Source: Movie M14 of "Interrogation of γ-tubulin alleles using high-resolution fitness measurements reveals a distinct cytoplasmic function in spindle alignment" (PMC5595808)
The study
The authors compare mutant alleles of γ-tubulin, the protein that nucleates microtubules, in budding yeast. They use genetic interaction screens and live imaging of the mitotic spindle. One allele, Y362E, replaces a tyrosine that is phosphorylated in vivo with a negatively charged residue that mimics phosphorylation.

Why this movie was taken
It is one of six movies (M10 to M15) of astral (cytoplasmic) microtubules in metaphase cells, either wild type or γtub-Y362E. The caption does not give the genotype; from the order it is probably γtub-Y362E, but this is unsure. Venus-Tub1 (α-tubulin) marks microtubules, shown in green; Spc42-Cerulean marks the spindle pole bodies, shown in red. The brighter pole body is taken as the old one. Single panel, live spinning-disk confocal imaging at 25 °C, probably shown as maximum projections. Stacks were taken every 5 s for 5 min (61 time points); the red channel was taken only every 10 s. No clock or scale bar is visible.

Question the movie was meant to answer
How many astral microtubules are present at each spindle pole over time, and how do they and the spindle behave relative to the mother cell and bud?

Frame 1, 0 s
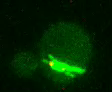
This is a budding yeast cell in metaphase, with a large mother and a small bud, both faintly outlined by unpolymerised Venus-Tub1. Yeast divides with its nuclear envelope intact, so the spindle pole bodies embedded in it nucleate two microtubule sets through γ-tubulin: nuclear microtubules that form the spindle, and astral microtubules that probe the cytoplasm. From other work, astral microtubules guided along actin by Kar9 and myosin, or pulled by cortical dynein, bring the spindle to the neck and align it, usually with the old pole toward the bud. The experiment asks whether a phosphomimetic γ-tubulin changes how many astral microtubules each pole carries and how they behave; this cell is probably the mutant, but that is unconfirmed.

At present the short, dense spindle lies wholly in the mother, with its bud-facing pole about one spindle length from the neck. It points toward the neck but is tilted roughly 30–35° from the mother–bud axis, so it is not yet well aligned. The brighter Spc42 pole, presumably the old one, faces the bud, and the fainter pole lies deeper in the mother. Both poles appear to carry astral microtubules: two short ones at the bud-facing pole, one pointing to the neck, and at the other a long, bright one, possibly a bundle, reaching toward the far mother cortex, plus a shorter one. In wild-type yeast the mother-facing pole usually carries few, short microtubules [PMC6754230], so this long one stands out. Projection and signal saturation make these counts provisional.

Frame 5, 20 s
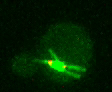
The astral microtubules are now probing the cytoplasm further, mostly by net growth at their distal plus ends. The one leading from the bud-facing old pole hardly changes for the first 5 s, then lengthens until its faint tip passes through the neck into the bud. The old pole moves far less than this tip, so polymerisation explains the advance better than a shift of the whole spindle. The shorter microtubule on the new-pole side and the one angled into the mother also lengthen. The long one barely extends, its tip staying close to the mother cortex, which has probably halted it.

Four astral microtubules or bundles are now resolved. I assigned the angled one to the old pole, but its base appears mid-spindle; it may come from either pole, overlapping the spindle in projection.

The spindle stays short and in the mother, with no clear pull toward the bud. Reaching the bud has therefore not yet produced visible movement; the tip may lack a firm cortical attachment, or opposing contacts may balance it.

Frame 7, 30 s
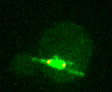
The astral microtubules now behave independently, as expected from dynamic instability: two shrink while two persist or grow. The long one from the new pole has switched from growth or pause to depolymerisation. Its tip retreats from the mother cortex by 25 s and only a short, faint remnant is left by 30 s. The angled microtubule shortens over the same 10 s to a stub. In other yeast work, the kinesin-8 Kip3 promotes such catastrophes, especially on long microtubules and at the cortex; this movie cannot identify the trigger.

The neighbouring new-pole microtubule instead extends toward the mother cortex and becomes the longest on that side. The bud-directed one keeps its tip at about the same place, now more distinct, so its earlier advance has paused.

The new pole is not drawn after its shrinking microtubule, which argues against strong end-on pulling at the cortex. The spindle keeps its length and shifts only slightly toward the bud, with a small tilt, too little yet to show directed movement.

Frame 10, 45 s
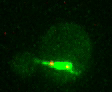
The spindle now moves away from the bud, back into the mother. Up to 35 s it holds still; it then shifts deeper by 40 s and again by 45 s, keeping its length while the new-pole end tilts away from the mother-side microtubule. The Spc42 signal at 45 s matches 40 s, probably a repeated exposure, so the tubulin better shows the latest position.

The long new-pole microtubule stays extended near the mother cortex until 35 s, then roughly halves as the spindle advances along its side. Shortening together with movement fits depolymerisation-coupled pulling at the cortex, unlike the earlier shrinkage, but the tip also retreats and the microtubule looks kinked at 45 s, so any attachment was probably brief. Dynein sliding is another possibility.

The bud-directed microtubule keeps or slightly gains length, and its tip slips back with the spindle, suggesting weak anchorage in the bud. Both stubs are gone by 35 s, leaving one resolved microtubule or bundle per pole.

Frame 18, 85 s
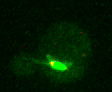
The spindle's retreat stops and reverses, so its position is still being set by changing astral contacts. The new pole's remaining astral microtubule is gone by 50 s, removing the likely backward pull. The spindle then stays nearly still in the mother until about 65 s. It moves back toward the bud mainly between 65 and 75 s: by 70 s the Spc42 poles have advanced about a third of a spindle length with the old pole leading, the tubulin shows the same shift by 75 s, and there is little further advance to 85 s.

At the old pole, the bud-facing array broadens from 50 s and resolves by 65 s into two microtubules, one toward the neck and one angled into the mother. They are hard to see at 70 s. A faint one reaches the neck by 75 s, as the advance ends, and only at 85 s does one run faintly through the neck into the bud; part of it was probably undetected at 80 s. Visible bud entry therefore comes after the movement. Capture at or near the neck, for example through Kar9–myosin, or simple release from the mother side fits the order better than pulling from inside the bud, though no motor is shown. The new pole seems to carry only a short new microtubule that does not reach the cortex, offering little opposition.

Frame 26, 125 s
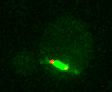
The spindle holds its distance from the neck while its astral microtubules turn over almost completely. The long bud-directed microtubule is reduced to a faint trace by 90 s and no longer detectable by 100 s. Its disappearance within 5 s seems too abrupt for ordinary depolymerisation, so fading, moving out of detection or detachment may contribute. The angled old-pole microtubule and the short new-pole one also go.

Both poles then rebuild. From 105 s the old pole extends a short microtubule toward the neck side, resolving by 125 s into probably two, neither entering the bud. The new pole grows one along the spindle axis, reaching toward the mother cortex by 120 s. A spot beside the mid-spindle at 100–105 s could be a fragment or a microtubule tilted through the projection.

Losing bud contact lets the spindle neither recoil nor lengthen, so no strong opposing pull was acting. It does turn about 10° further from the mother–bud axis, so without a bud-directed microtubule its alignment, rather than its distance from the neck, is what slips. The new mother-side microtubule has not yet produced visible retreat.

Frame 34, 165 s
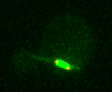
The spindle makes a second, smaller retreat into the mother and then holds while its old pole re-establishes bud contact. By 140 s both poles lie deeper at nearly constant separation, with a steeper tilt that partly relaxes later. The new pole's microtubule persists toward the mother cortex without clear shortening and swings to a different angle. Cortical sliding, perhaps by dynein, therefore fits better than depolymerisation-coupled pulling, but the old pole's growing microtubule pushing near the neck could also contribute.

The new pole's microtubule is undetectable at 150 s, yet the spindle does not rebound, suggesting little stored tension. A short one, probably regrown, appears by 160 s.

Of the old pole's two short microtubules, one fades while the other, or a bundle, lengthens through the neck and well into the bud by 165 s, with the old pole nearly stationary after 140 s. Polymerisation explains most of this; the last 5 s jump may include faint tip signal previously missed. Bud entry has not yet produced bud-ward motion.

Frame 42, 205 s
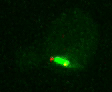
The spindle is drawn toward the bud, loses that contact and then slips back slightly. From 165 to 180 s both poles advance by about 0.4 of a spindle length with no clear lengthening, while the old pole's microtubule shortens. For the first 5 s its tip stays inside the bud as the pole approaches it, which fits pulling on a captured end that depolymerises, or sliding along the cortex. The tip then withdraws to the neck by about 180 s. In all, the microtubule loses nearly twice the length that the spindle travels, so the attachment was slipping or brief. By 200 s it is undetectable, leaving the old pole with no resolved astral microtubule.

The new pole's microtubule persists and becomes about one and a half times as long. Its tip stays close to the mother cortex while the pole moves away from it, so it is paid out by growth and does not hold the spindle back. The whole cell drifts in the field from about here, so position has to be judged against the neck. Judged that way, the spindle creeps a little closer to the neck between 180 and 200 s, although no bud-directed microtubule remains to explain it. At 205 s its tubulin slips back by roughly 0.2 of a spindle length, which one time point cannot assign to a mother-side pull. The apparent gap at the old pole reflects repeated Spc42 signal from 200 s, not detachment.

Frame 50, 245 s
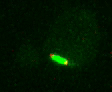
The spindle's slip into the mother proves small, and it then moves bud-ward again to lie nearer the neck than at any earlier time. The whole cell drifts in the same direction between 200 and 210 s and accounts for about half of the apparent retreat; relative to the neck, both poles lie only about 0.15 of a spindle length deeper at 210 s than at 200 s. The new pole's microtubule shortens by withdrawal of its tip from the mother cortex, while that pole hardly moves within the cell. This is ordinary depolymerisation rather than the capture and shortening that would reel the spindle in.

By 220 s that microtubule is a faint stub and the spindle is already moving bud-ward, now with the cell almost still. It advances about a quarter of a spindle length by 230 s and slightly more by 240 s, tilting more steeply. No old-pole astral microtubule is resolved to pull it. Loss of the mother-side microtubule may have freed it, and a bud-directed microtubule too dim to detect may be pulling. Elastic recoil of the nucleus seems insufficient alone, because the return goes past the position held before the slip.

From 230 s the new pole probably regrows a short, faint microtubule. Its growth follows most of the return, so pushing is unlikely to have started it.

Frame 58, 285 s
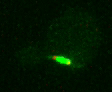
The spindle reaches its closest approach to the neck and then swings back into the mother, so even late in the recording it is not held stably there. It drifts slightly bud-ward and steepens up to 260 s, when the old pole lies about 0.6 of a spindle length from the neck. Tubulin then moves deeper at 265 s, the poles follow by 270 s and again by 280 s, about 0.3 of a spindle length in all, and the spindle holds at 285 s, less tilted.

The old pole regains a short microtubule by about 260 s, before the retreat begins, extending almost to the neck but not visibly into the bud. Its tip stays near the neck while the old pole backs away, so the microtubule lengthens as the spindle retreats. Growth pushing against the cortex beside the neck could therefore drive the movement, and the old pole moving farther than the new one agrees with this.

The new pole's faint microtubule lengthens toward the mother cortex until about 270 s. It is clearly shorter at 280 s, then partly re-extends. Cortical pulling could also contribute, but the tip recoils more than the pole advances, so any attachment was slipping or brief. The pole separation falls by about a sixth, which probably reflects tilt in depth rather than true spindle shortening.

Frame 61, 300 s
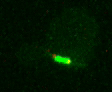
The spindle holds its place in the mother near the neck while each pole extends one faint astral microtubule. The new pole's microtubule lengthens toward the mother cortex, mainly after 290 s. The old pole's stays short until 290 s, then by 295 s points at a different angle and reaches farther toward the neck; at 300 s it is too faint to place its tip. Both poles show only a small sideways drift, so neither microtubule is visibly pulling or pushing the spindle along its axis. A tip that has turned toward the neck opening would probably no longer push, although balanced forces would look the same.

Over five minutes the spindle stays short and in the mother, consistent with metaphase throughout. It moves back and forth as microtubules at either pole form and disappear, but not around a fixed place: the old pole lies about 1.1 spindle lengths from the neck at first, 1.4 after each of the first two retreats, 0.6 at 260 s and 0.9 now. It stays 20–45° off the mother–bud axis, so it comes nearer the neck without aligning. Usually zero to two microtubules were resolved per pole, but bleaching makes the later counts minimum values. This single cell cannot show whether γ-tubulin phosphomimicry causes the instability.

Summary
The yeast spindle is positioned by astral microtubules, which grow from each pole body, touch the cortex and disappear while the nuclear spindle keeps its shape. At 0–20 s both poles carry astral microtubules, and one from the old pole grows to and through the neck. By 30 s the long new-pole microtubule has shrunk from the mother cortex. The spindle retreats into the mother by 45–50 s and returns bud-ward at 65–75 s, before a microtubule is seen in the bud at 85 s. That contact is lost by 100 s, both arrays rebuild by 125 s, and a smaller retreat follows by 140 s. A bud-directed microtubule returns by 165 s, then shortens as the spindle advances to 180 s. The whole cell drifts between about 100 and 230 s, so movement has to be judged against the neck: the retreat at 205–210 s is then only slight, the bud-ward movement continues to a closest approach at 260 s, and a true retreat follows at 265–280 s. At 300 s the spindle is still short and in the mother, consistent with metaphase. Motors, cortical anchors and bud-site forces are not labelled, so pulling mechanisms are inferred.

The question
Partly answered. Each pole usually shows zero to two resolved astral microtubules or bundles: about two per pole at 0 s, one per pole at 45 s, probably two at the old pole and one at the new at 125 s, none at the old pole and one faint one at the new at 245 s, and one faint one per pole at 300 s. Bundling, projection and fading make these minimum counts, especially later. Microtubules at the two poles change independently. The old pole stays in the mother, 0.6 to 1.4 spindle lengths from the neck and nearest late in the recording, while the spindle remains 20–45° off the mother–bud axis at roughly constant length. Of the sibling movies, M10–M12 show few long mother-directed microtubules, whereas M13, this cell and M15 do show them, as expected if the last three are Y362E; but the genotypes are unconfirmed and single cells cannot show what Y362E does.

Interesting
1. Bud entry and spindle movement are loosely coupled: reaching the bud at 20–30 s brings only a slight shift, the advance at 65–75 s precedes visible bud entry, and only at 165–180 s does advance follow it, with the microtubule losing nearly twice the length the spindle travels. Attachments may slip (moderately sure). Imaging Kar9 or dynein with microtubule tips, and deleting each, would test this.

2. The spindle moves bud-ward at 215–230 s with no resolved old-pole microtubule, just after the mother-side microtubule shrinks, and passes its earlier position. Release of a tether or an undetected microtubule could explain it; elastic recoil alone seems insufficient (low confidence in cause). Brighter tubulin labelling with a nuclear-envelope marker, or laser cutting of the mother-side microtubule, would separate these.

3. The new pole repeatedly grows long mother-directed microtubules, although in wild-type yeast this pole usually carries few, short ones [PMC6754230]. The first two retreats coincide with them, but the last also coincides with an old-pole microtubule growing against the neck region, so pulling and pushing may both act (moderately sure of regrowth, less of its role). Old and new are assigned from Spc42 brightness, which is clear early but similar at the two poles after about 160 s. Pole-specific counts and Kar9 or dynein asymmetry should be compared in many wild-type and Y362E cells, with dynein deletion testing the pull.

